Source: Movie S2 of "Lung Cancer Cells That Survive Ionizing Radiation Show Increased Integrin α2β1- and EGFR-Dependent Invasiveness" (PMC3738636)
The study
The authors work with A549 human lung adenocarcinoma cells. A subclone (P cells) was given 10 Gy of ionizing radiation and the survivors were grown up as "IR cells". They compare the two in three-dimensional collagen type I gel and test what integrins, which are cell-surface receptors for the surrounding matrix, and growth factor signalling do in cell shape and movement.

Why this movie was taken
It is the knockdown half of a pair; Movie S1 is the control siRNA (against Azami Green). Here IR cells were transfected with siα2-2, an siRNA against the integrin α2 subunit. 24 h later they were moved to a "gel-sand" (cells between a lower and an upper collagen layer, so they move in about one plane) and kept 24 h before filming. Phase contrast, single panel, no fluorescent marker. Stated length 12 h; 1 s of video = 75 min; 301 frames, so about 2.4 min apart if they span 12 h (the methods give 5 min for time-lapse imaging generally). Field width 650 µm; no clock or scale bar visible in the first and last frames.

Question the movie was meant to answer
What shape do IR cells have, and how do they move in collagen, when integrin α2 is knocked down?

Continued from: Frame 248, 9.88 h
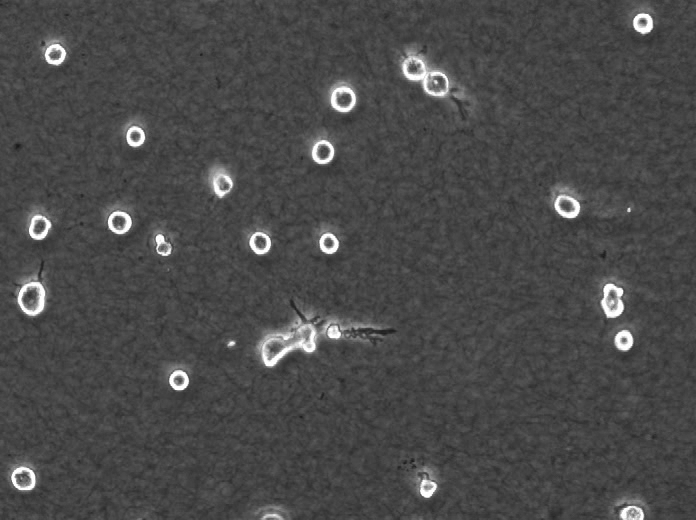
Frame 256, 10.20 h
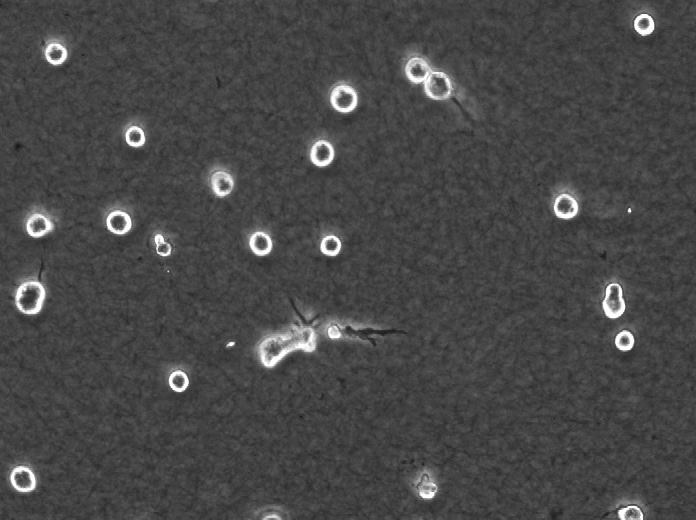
The cells on collagen keep exchanging one protrusion for another, and the daughter that moved remains the best explorer. Its leading strand gains 8–9 µm, most of it between 10.08 and 10.16 h, to reach roughly 65 µm beyond the compact body, while its beaded stretch becomes smoother and darker. Renewed tension at the front could straighten it, yet the body does not follow, so either the front grip or the rear contraction is now too weak.

The larger cell of the upper pair narrows its forked process into one straight strand, and both partners shift about 3 µm toward it, so a little traction is likely. The isolated cell rounds up instead, with almost no travel.

The small tapered cell loses its compact bright outline around 10.16 h, as does a cell near the apoptotic remains, which suggests modest flattening, though a slight focus change could contribute. The dumbbell settles by 10.00 h into a smooth, unequal pin shape. Multiple blebs no longer explain it well, but no division is completed.

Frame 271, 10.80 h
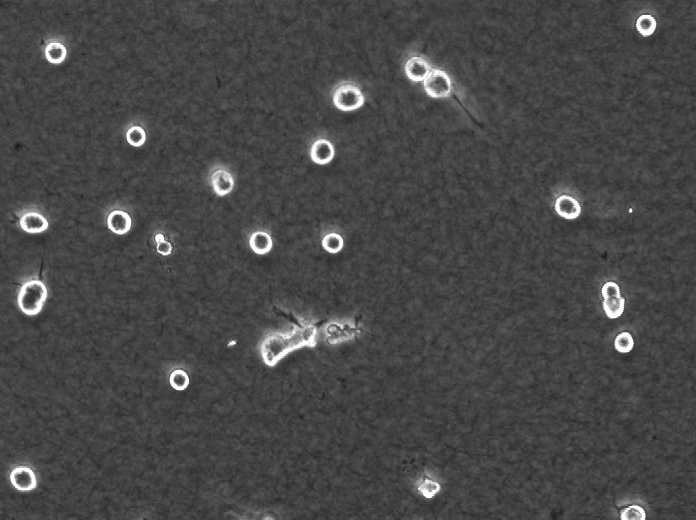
The longest explorer among these α2-depleted cells finally lets go. The daughter that moved holds its leading strand out until 10.40 h, then loses about 25 µm by 10.48 h and roughly 40 µm in all. Such sudden recoil fits tip adhesions failing under tension, and the body is not pulled forward. The shortened strand becomes beaded, and by 10.80 h the compact bright body has given way to a cluster of small rounded blebs. Strong cortical contraction after detachment, or the start of cell death, could do this; a small dark branch at the far end suggests some remaining actin activity.

The cell near the large lobed body moves better: its pointed inner end pulls in after 10.48 h, its body gains 5–6 µm, and a process shows on its outer side by 10.80 h. The isolated cell shifts out and returns, while the upper pair's strand lengthens without moving its cell.

The blurred cell at the lower edge changes from a rounded body to a drawn-out one, so it is spreading or elongating. The dumbbell's lobes become separately outlined by 10.80 h, favouring two cells or late division over my one-cell reading.

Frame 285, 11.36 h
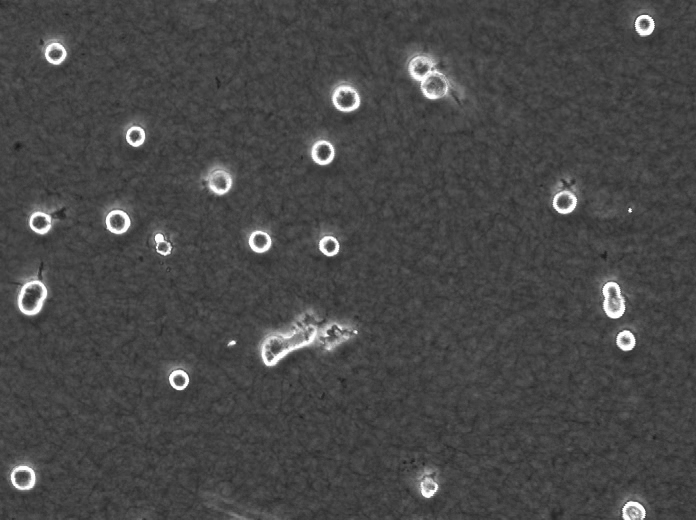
The cells mostly let go and start again, and one shows clearly that traction can follow a change of grip. The cell near the large lobed body swaps its outer process for a dark one on its inner side, visible from 11.16 h. Its body rounds and shifts about 8 µm that way, cancelling its last advance. The isolated cell rounds up by about 11.08 h, then sprouts a branched process by 11.28 h, ending some 5 µm nearer that side.

The larger cell of the upper pair gradually loses more than half its strand's reach from about 11.00 h. Its slowness fits active withdrawal or slipping adhesions better than sudden rupture. Its partner gains an irregular process.

In the daughters' group, the sister's long process collapses into ruffles between 11.16 and 11.28 h, suggesting abrupt release. The blebbed daughter becomes an irregular cluster, so its death is possible though not shown. By contrast, the cell at the lower edge is now a pair of long, blurred streaks spanning at least 60 µm, the most elongated shape in the field; it may have escaped full knockdown.

The dumbbell regains one continuous outline, weakening the late-division and two-cell readings.

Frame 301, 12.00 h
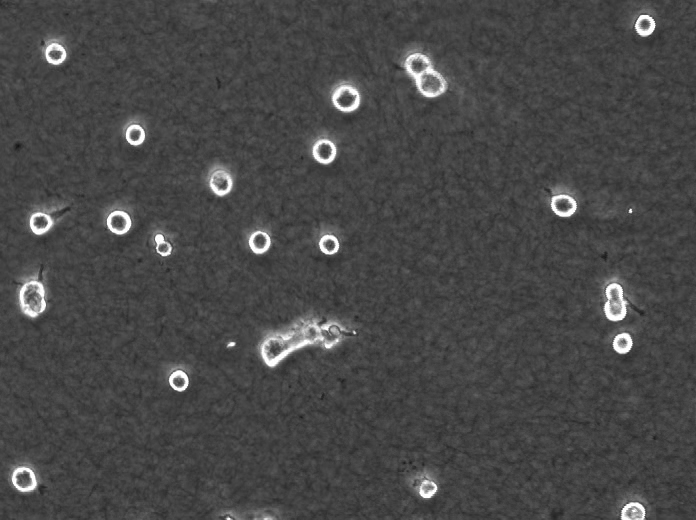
The cells end the movie as they began, mostly round and still exchanging short-lived protrusions for little travel. The larger cell of the upper pair loses its remaining strand by about 11.68 h, and both partners shift 3–4 µm away from that side. The isolated cell drops its branched process by 11.48 h, becomes oval and sprouts a thin new one by 12.00 h.

Actin still pushes outward: the dumbbell grows a process of roughly 20 µm from about 11.56 h, and the cell near the large lobed body lengthens its own until about 11.8 h, then shortens it. Neither body advances much, so traction remains the probable limit. The large lobed body still holds its old thin process in the same place, showing that one anchored extension can last for hours without moving its cell.

After 11.88 h this lobed body abruptly roughens, perhaps by blebbing or flattening. The blebbed daughter gathers into a rounded outline with a dark tip, beside its sister again, so it probably survives. The elongated cell at the lower edge shortens into bright bodies at the field margin.

Impaired grip after α2 knockdown explains this behaviour well, but attributing it to α2 needs the control movie.

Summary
Cells move through collagen by pushing out actin-based protrusions, anchoring them through integrins such as α2β1, pulling the body forward with actomyosin and releasing the rear. In these α2 siRNA-treated cells, pushing and contraction persist, but anchorage seems to be the weak step. Nearly all cells are round at 0.00 h and most still are at 12.00 h, close to their starting places. A minority extend processes, shift a few micrometres and let go. The isolated cell repeats this from about 7.28 to 8.16 h, makes one near-crawling step of about 6 µm by 9.24 h, then loses it. The upper pair's larger cell grows a process of roughly 60 µm, which collapses around 8.9–9.2 h without moving the body far. One cell probably divides at 4.60–4.68 h. One presumed daughter then squeezes its body about 20 µm along its leading strand at 7.2–7.9 h, parts from its sister by 9.24 h, and recoils at 10.40–10.48 h. Another cell dies, probably by apoptosis, from about 5.00 h. From about 8.3 h a protrusive, later elongated cell appears at the lower edge.

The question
With α2 knocked down, IR cells are mostly round and nearly stationary. Of the cells that can be followed singly, nearly all finish within about 6 µm of where they began; the isolated cell and the one near the large lobed body end 12–14 µm away, and the large neighbour of the daughters about 25–30 µm. Most protrusions do not hold (3.60, 6.64, 9.24 h), but not all fail: the large lobed body keeps a thin process in place from about 1.4 h to the end, fading only near 6.5–6.9 h, and one daughter truly moves. The control siRNA movie (S1) looks very different: most IR cells there are elongated or branched from the start, and their outlines over the movie sweep 3.3 times the starting cell area against 1.8 times here. Elongated or irregular outlines make up 80–100% of objects there and 10–20% here, though touching cells merge in that count. In Movie S3, an α2β1-blocking antibody added after about 8 h is followed by a partial fall in such outlines, from about 90% to 55%, with recovery after washout. Together these support a role for α2 in elongation and travel. No movie reports the knockdown level, each is one field, and residual α2β1 or other receptors may support the remaining traction.

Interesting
1. Cells differ strongly: many stay smooth and round for 12 h while a few protrude repeatedly and the lower-edge cell elongates. Uneven knockdown could explain this, as could cell state or local collagen. The difference is clear, its cause a guess. Staining α2 in the same cells after filming, or rescue with siRNA-resistant α2, would test it.

2. The clearest body movement follows a probable division: a daughter's body narrows into beads and regathers along its strand. The mother had itself been branched in the first hour, so it may have been less depleted from the start; post-mitotic spreading or contact with the neighbour could also favour adhesion. I am fairly sure of the division and the movement but unsure of the link, since this is one case. Filming many divisions with a chromatin marker, with and without neighbours, would help.

3. Retracting processes sometimes leave dark specks; those beside the small tapered cell remain to 12.00 h. They could be membrane torn off at surviving adhesions, meaning some bonds outlast the process. I am moderately sure they come from the cell, less sure what they are. Membrane dye with β1 and α2 staining, plus collagen reflection imaging, would show their content and whether fibres were pulled.

